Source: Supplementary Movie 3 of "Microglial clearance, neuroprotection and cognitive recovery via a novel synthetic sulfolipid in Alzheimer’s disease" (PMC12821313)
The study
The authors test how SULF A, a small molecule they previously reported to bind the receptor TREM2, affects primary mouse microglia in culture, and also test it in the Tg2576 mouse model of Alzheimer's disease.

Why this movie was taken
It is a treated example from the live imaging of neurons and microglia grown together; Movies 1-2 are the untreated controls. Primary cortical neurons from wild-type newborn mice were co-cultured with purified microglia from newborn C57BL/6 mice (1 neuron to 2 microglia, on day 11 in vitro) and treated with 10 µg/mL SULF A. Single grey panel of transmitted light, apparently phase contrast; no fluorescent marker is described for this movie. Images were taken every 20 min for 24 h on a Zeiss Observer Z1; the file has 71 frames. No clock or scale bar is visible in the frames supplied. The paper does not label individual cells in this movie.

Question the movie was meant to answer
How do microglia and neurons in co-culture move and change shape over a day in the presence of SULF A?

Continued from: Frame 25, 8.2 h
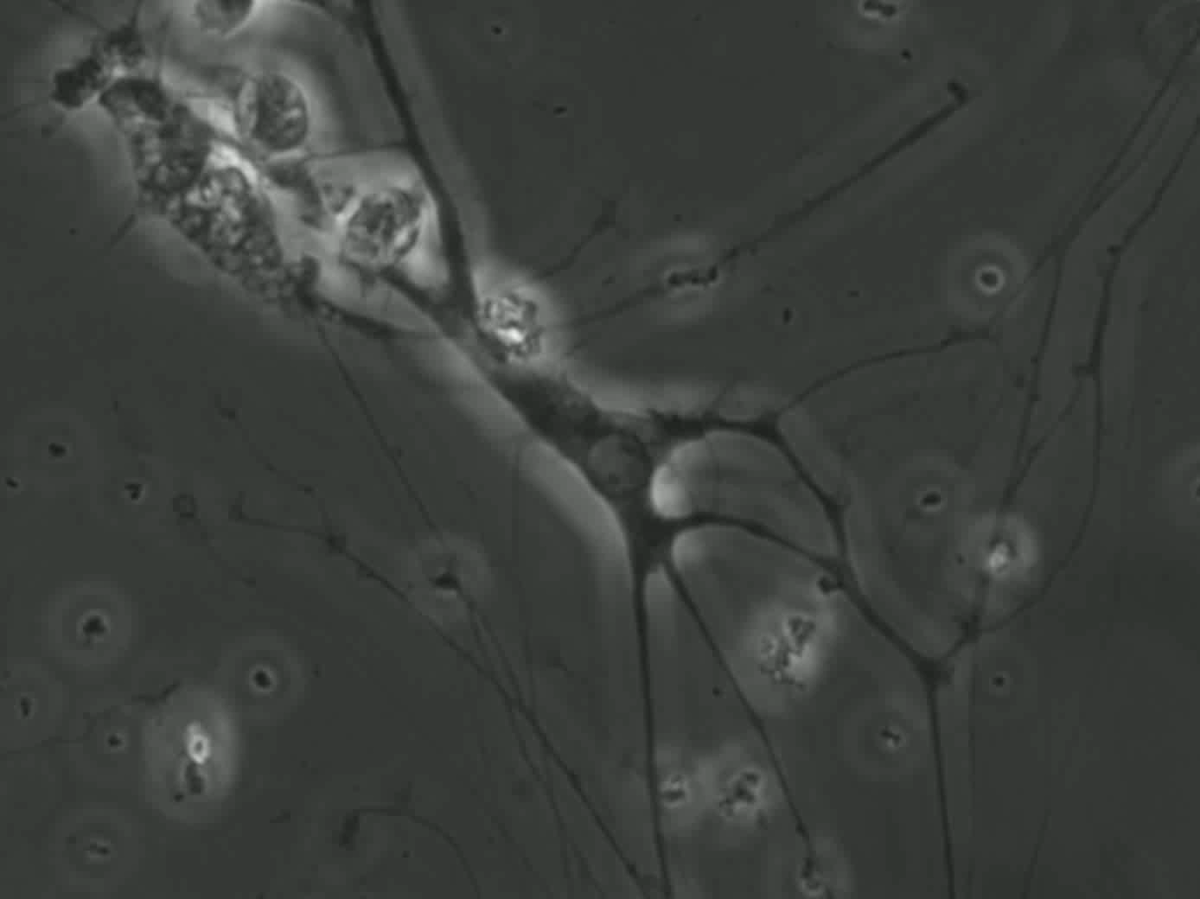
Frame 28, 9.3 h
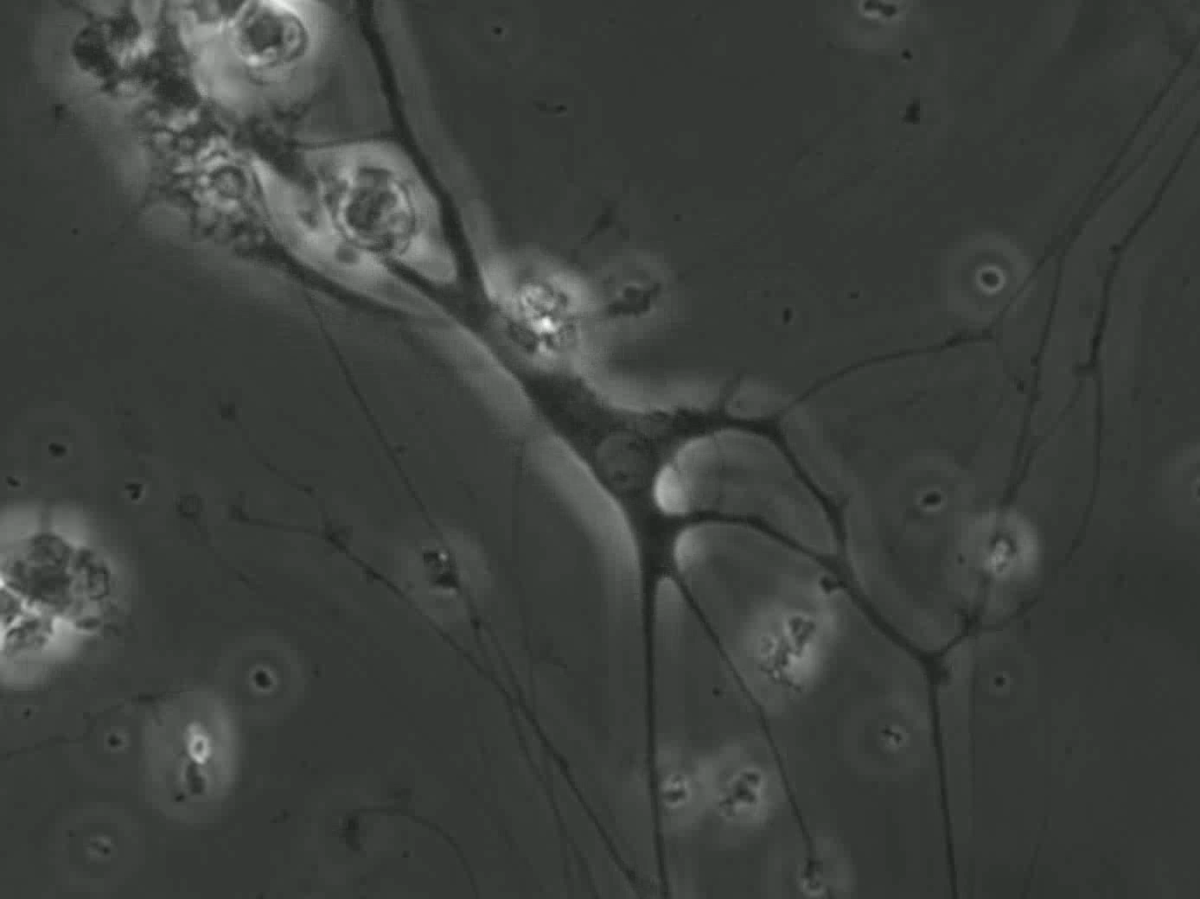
The abandoned microglial tail beyond the fork has moved from slow shortening to rapid collapse. Its tip ran back toward the granular junction cell between 8.2 and 8.9 h, then slowed, and by 9.3 h only a compact dark clump remains beside that cell. The beaded swelling along it lengthened and shortened as the tip met it, suggesting that the contents were gathered inward by lost adhesion plus cytoskeletal contraction or disassembly. A faint strand stays on the substrate along its old path, and a dark particle was left near where the tip had been, probably shed as the tip let go. Its base lies against the granular cell, which may be holding or reeling it in; a process of that cell itself is not excluded.

The microglial crowd shifted away from the fork, uncovering more intact left-hand neurite, while its rounded members spread and rounded again within an hour. The bright area between the neurites stayed largely unchanged, so the "lamella" may be partly phase halo.

A new vacuolated microglia entered after 8.9 h and now covers a debris particle; uptake is unproven. The neuronal body and its fork processes remain intact, and the joined base of the two lower processes has lengthened slightly.

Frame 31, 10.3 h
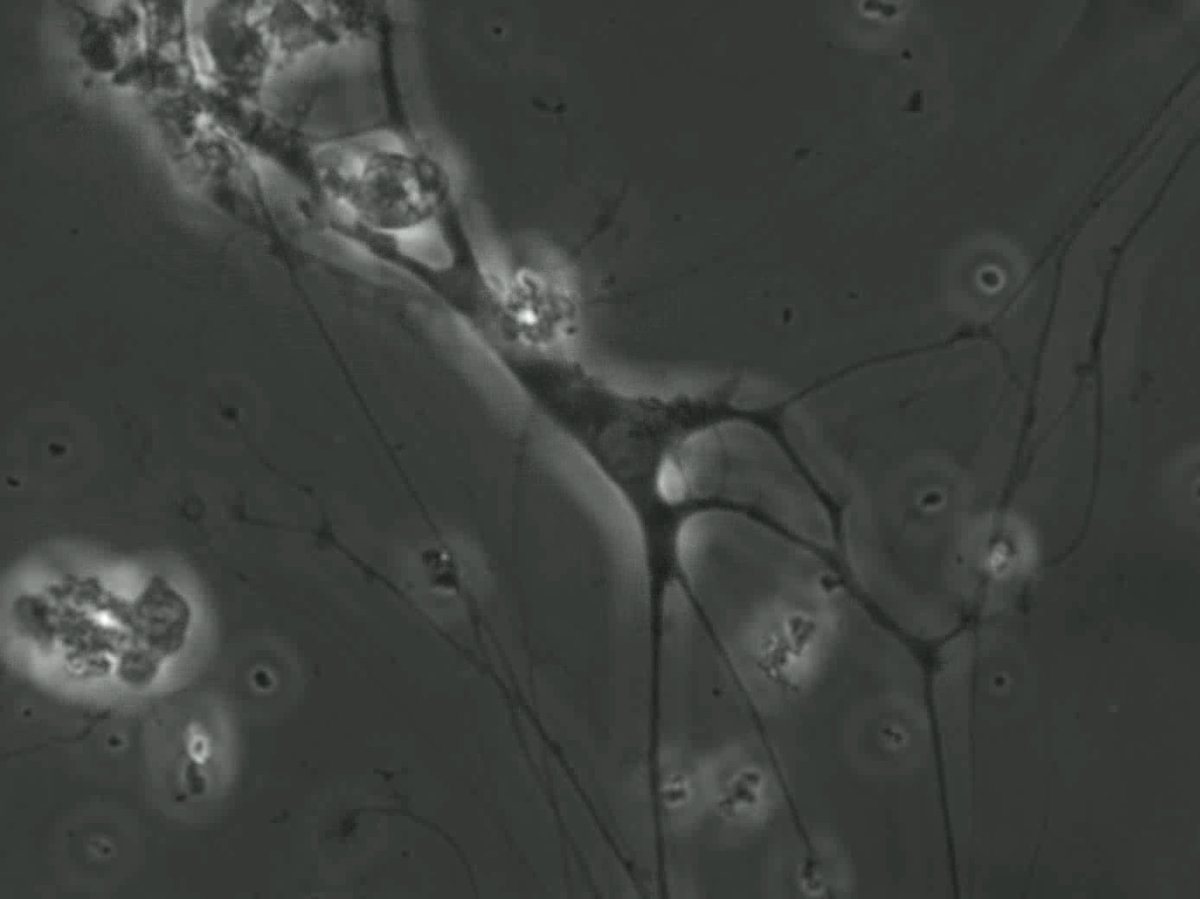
The microglia keep cycling between spreading and rounding, and the remains of the abandoned tail have reached one of them. The dark clump moved into the granular junction cell's outline by 9.9 h, leaving a faint strand. This fits that cell taking up or absorbing a neighbour's discarded fragment, but adhesion to its surface, or retraction of its own process, would look the same.

The newcomer spread into an angular shape at 9.6 h, became round and refractile at 9.9 h, then lengthened with blunt lobes by 10.3 h. Such quick recovery suggests loosened adhesion and cortical contraction followed by renewed protrusion, rather than death. A debris particle near its path vanished between 9.6 and 9.9 h; capture is plausible, but it could have drifted off.

In the crowd, one rounded cell spread while another broadened against the upright process, which bent more. The adjoining fine neurite's attachment shifted toward the crowd, consistent with traction. The neuronal body and fork persist, but a fine neurite link on the far side now looks interrupted, probably through detachment, with no large microglial cell there.

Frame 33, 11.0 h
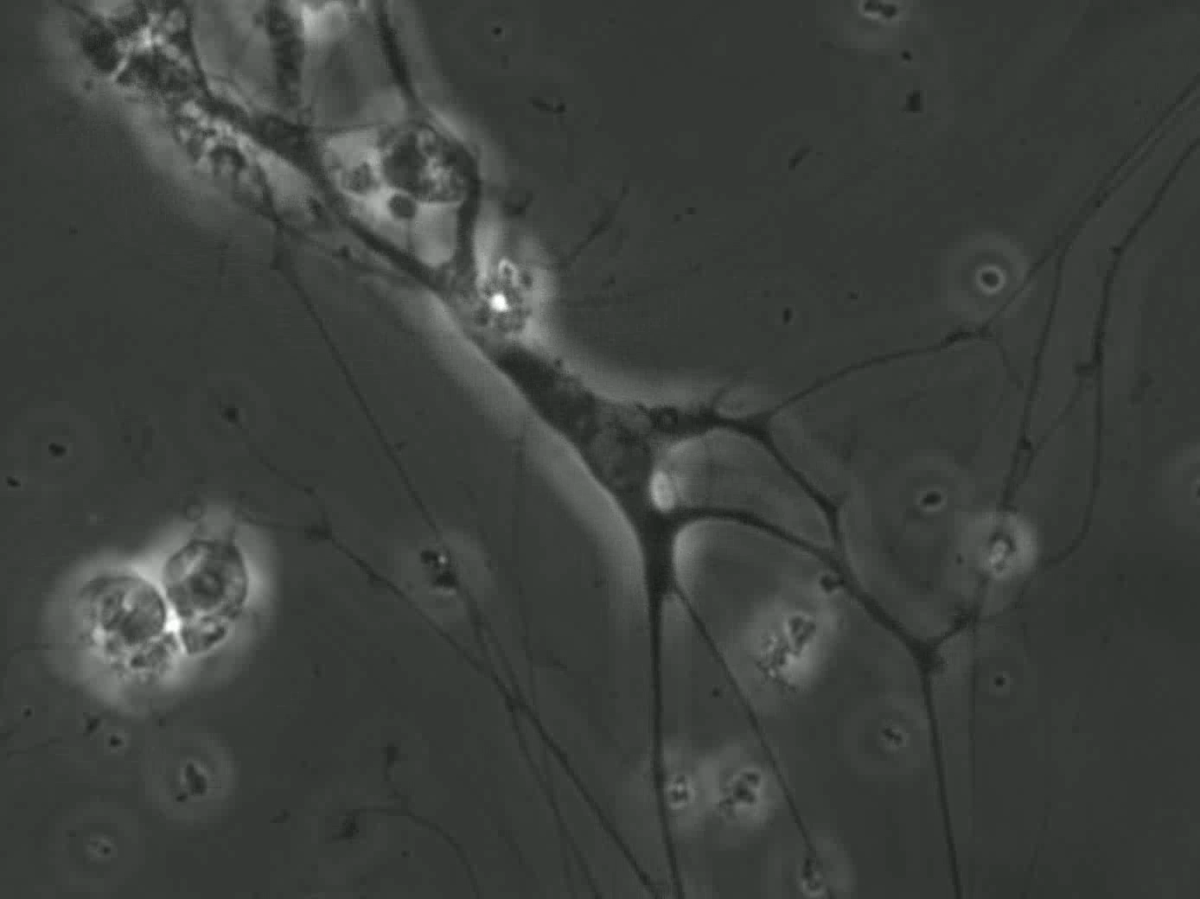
The newcomer microglia has resolved into two similar-sized rounded bodies, probably by dividing. Its rounding by 9.9 h, lobed elongation at 10.3 h, narrow granular bridge at 10.6 h and clear cleft by 11.0 h fit mitotic rounding followed by cytokinesis, so my loosened-adhesion explanation may be incomplete. Each body is about two-thirds as wide as the rounded cell at 9.9 h. I see no clear chromosome figure, and two tightly apposed cells separating remains possible.

Meanwhile the pair advanced toward a fine neurite's end, and a blunt protrusion now nearly reaches it. A refractile piece of debris was drawn against the cell's edge at 10.6 h and has left its old place by 11.0 h, when a small lobed body of similar size clings to one daughter; it may be stuck to the surface or partly engulfed. A nearby dark particle is also gone, by capture or drift.

In the crowd, the cell between the neurites moved against the upright process, bowing it outward. The fork hardly moved in this time, so the load stayed mainly on that process, and the neuron stayed continuous.

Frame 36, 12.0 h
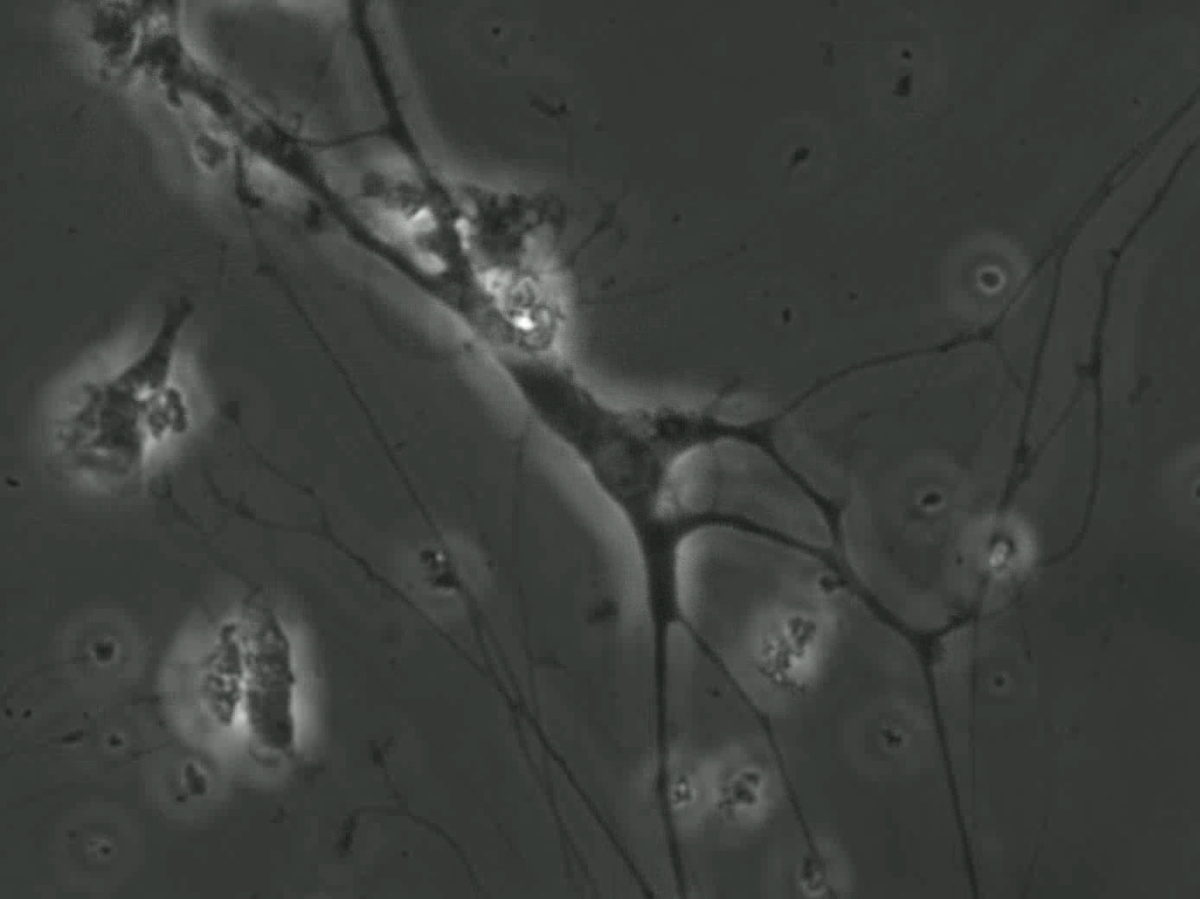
The two newcomer cells have gone from touching to independent crawling, which strengthens the case for a completed division, though separation of two existing cells still fits. They remained joined by granular material at 11.3 h, parted by 11.7 h, and then one polarised, its new tapered process thickening by 12.0 h toward the crowded neurite, as expected of renewed actin-driven protrusion. The other lengthened beside a second, parallel granular strip; whether this strip is part of it or a separate clump is unclear. A thin strand runs between the separated cells, either a retraction fibre or a fine neurite. The neurite end they covered reappears, and so, at 11.3 h, does the debris the newcomer had covered at 9.3 h, barely displaced, so neither was removed by being crawled over.

In the crowd, the microglia between the neurites crossed the upright process within 20 min and spread on its outer side, leaving granular material on the inner side. The process straightened at once and stayed continuous, which fits elastic recoil once the cell stopped bowing it outward. A neighbouring microglia left the field by 11.7 h.

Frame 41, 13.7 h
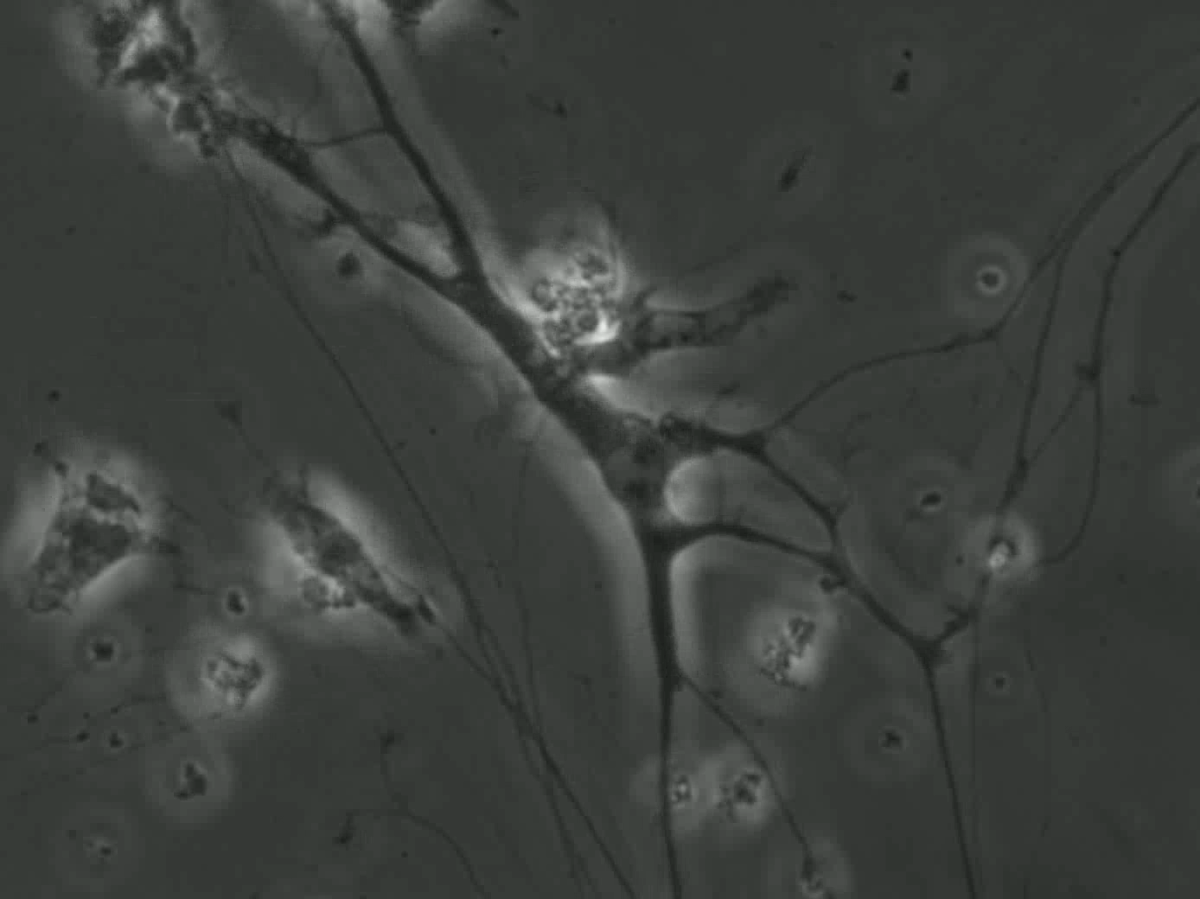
The microglia are still patrolling, and one has probably captured debris while also dropping a load. The lower newcomer cell's second granular strip was not part of a folded cell: it trailed behind at 12.7 h and stayed put as a compact clump from 13.0 h when the cell crawled on. This could be carried debris, shed material or undigested remains, so contact does not always end in uptake. A dark particle emerged beside it. The cell's front reached the debris on the fine neurites by 13.0 h, and that debris is gone from its spot by 13.4 h. The cell then stretched along this fibre bundle by 13.7 h, and the neurites stayed continuous. Its sister lost the process aimed at the crowd, rounded, then crawled away.

In the crowd, the remaining inner-side material cleared by 12.7 h, exposing an intact fork. From 13.4 h a granular process grew outward from this cell mass, probably by actin-driven protrusion, though it could be a second cell emerging.

The neuron persists, and its two lower processes keep joining from the base outward: the joined stretch has grown by about two nuclear diameters since 8.2 h. In other neurons such zippering occurs when adhesion between shafts outweighs their tension [PMC5478281]. No microglia touches this junction.

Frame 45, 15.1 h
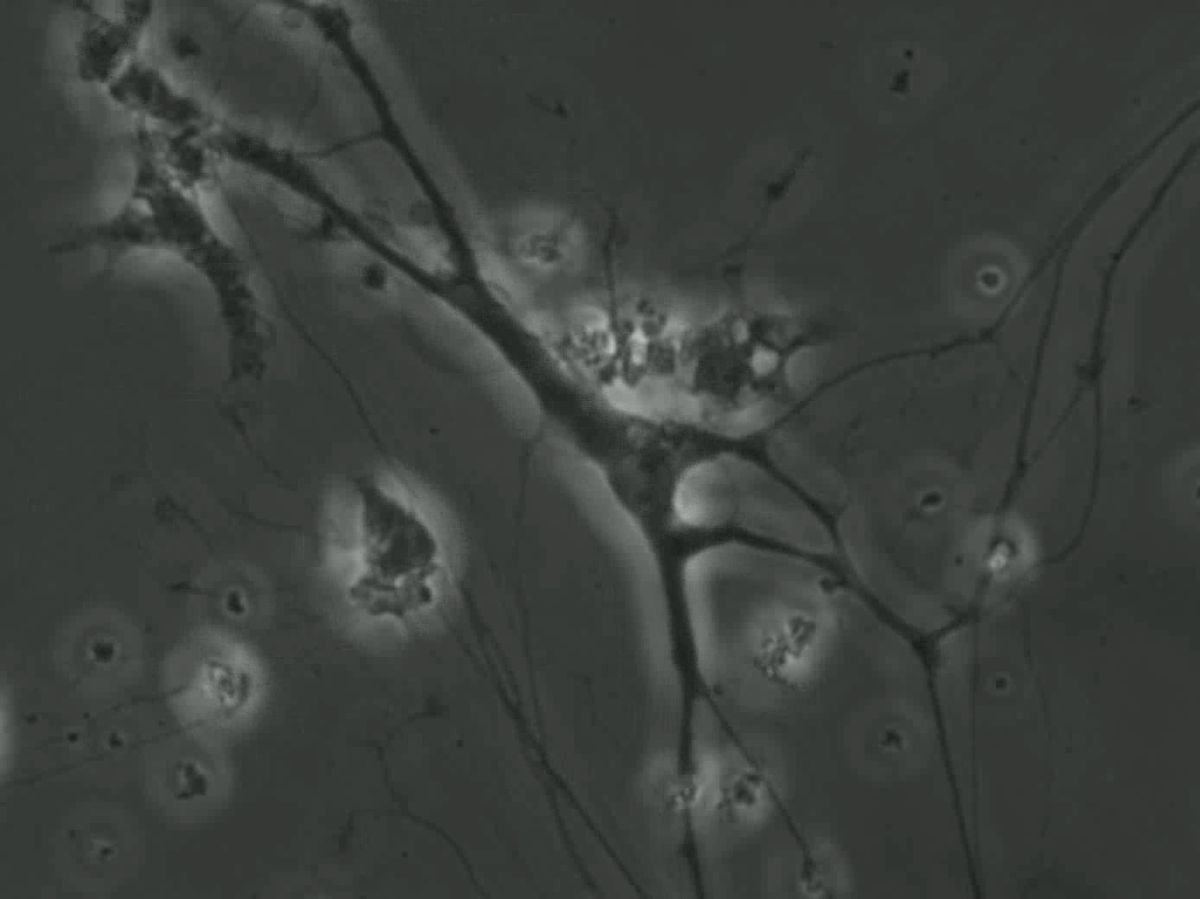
The outer microglial mass is shifting its contents into the process it sent out, which argues against simple protrusion alone. Vacuoles and a dark body filled that process by 14.1 h, narrowed to a thin granular neck at 14.4 h, then sat in a broad band along the neuron. By 15.1 h two masses abut, the outer one with a large clear vacuole. A cell pulling its body forward by actomyosin contraction fits, but so does a second cell emerging. A small granular clump stays behind, either shed material or uncovered debris.

The lower newcomer cell released the fine fibre bundle, rounded by 14.4 h, then re-spread and reached the long fine neurite, which remains traceable on both sides of it. This recovery suggests an adhesion cycle rather than death. Its sister left the field.

At the left-hand neurite, a microglia extended two long processes, mostly after 14.7 h, probably by actin-driven protrusion. The neuron's lower process shifted sideways slightly but stays continuous, suggesting altered tension of unclear source.

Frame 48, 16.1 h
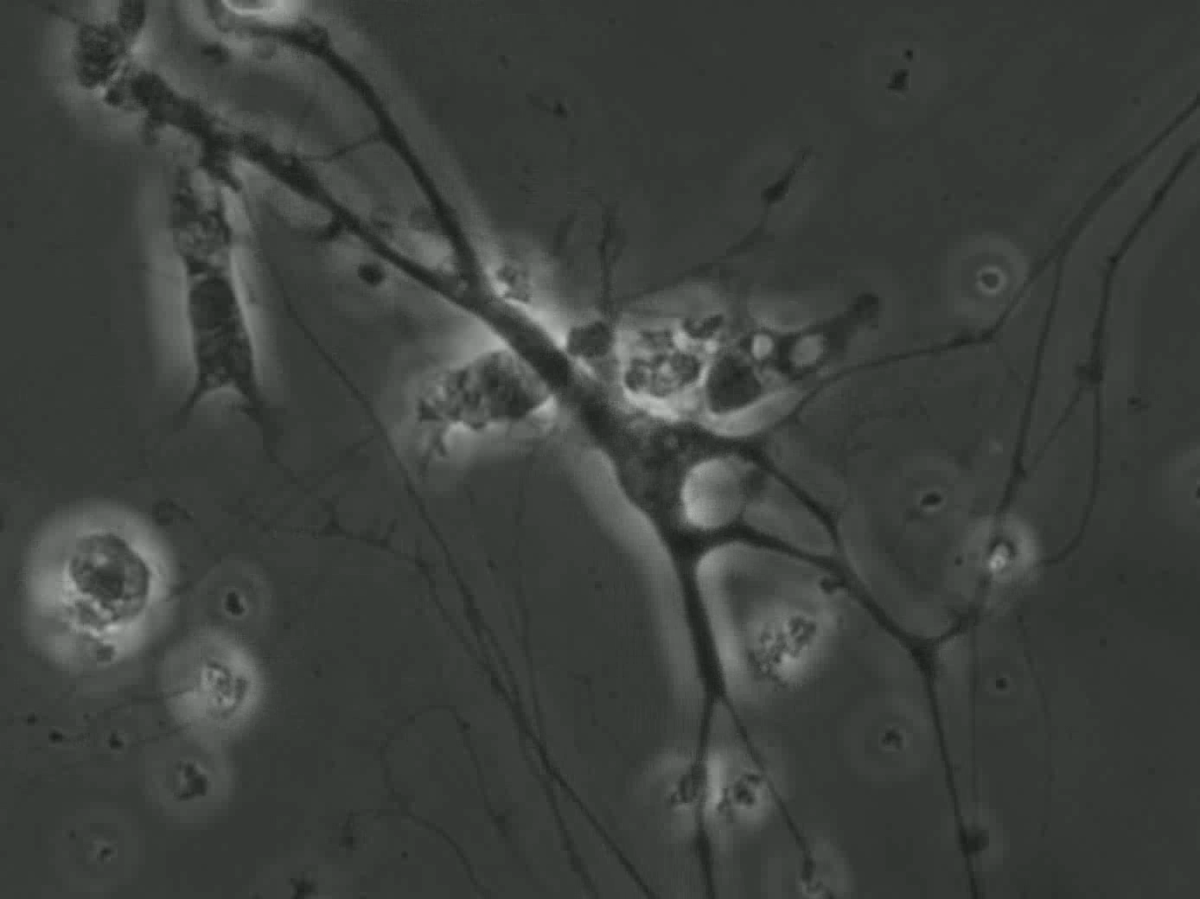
The microglia are leaving and revisiting the neurites within tens of minutes, so contacts remain brief. The long process at the left-hand neurite was the front of a whole cell: by 15.8 h a vacuolated microglia had crawled off, leaving granular material behind, and spread against the lower newcomer, which had rounded up. By 16.1 h they had parted. An elongated, fork-tipped cell now lies beneath the left-hand neurite, a rounded one lies farther out, and a granular one presses against the thick shaft. As another cell had entered from the field's edge, I cannot assign these three identities. The long fine neurite beneath them persists, so I see no sign that it was engulfed.

The outer mass extended a blunt, vacuole-bearing process along the neuron, probably by actin-driven protrusion. The clump left behind moved toward the shaft after 15.8 h, perhaps dragged by a microglial process. The neuron's lower process kept shifting the same way but stayed continuous, consistent with a lasting change in tension.

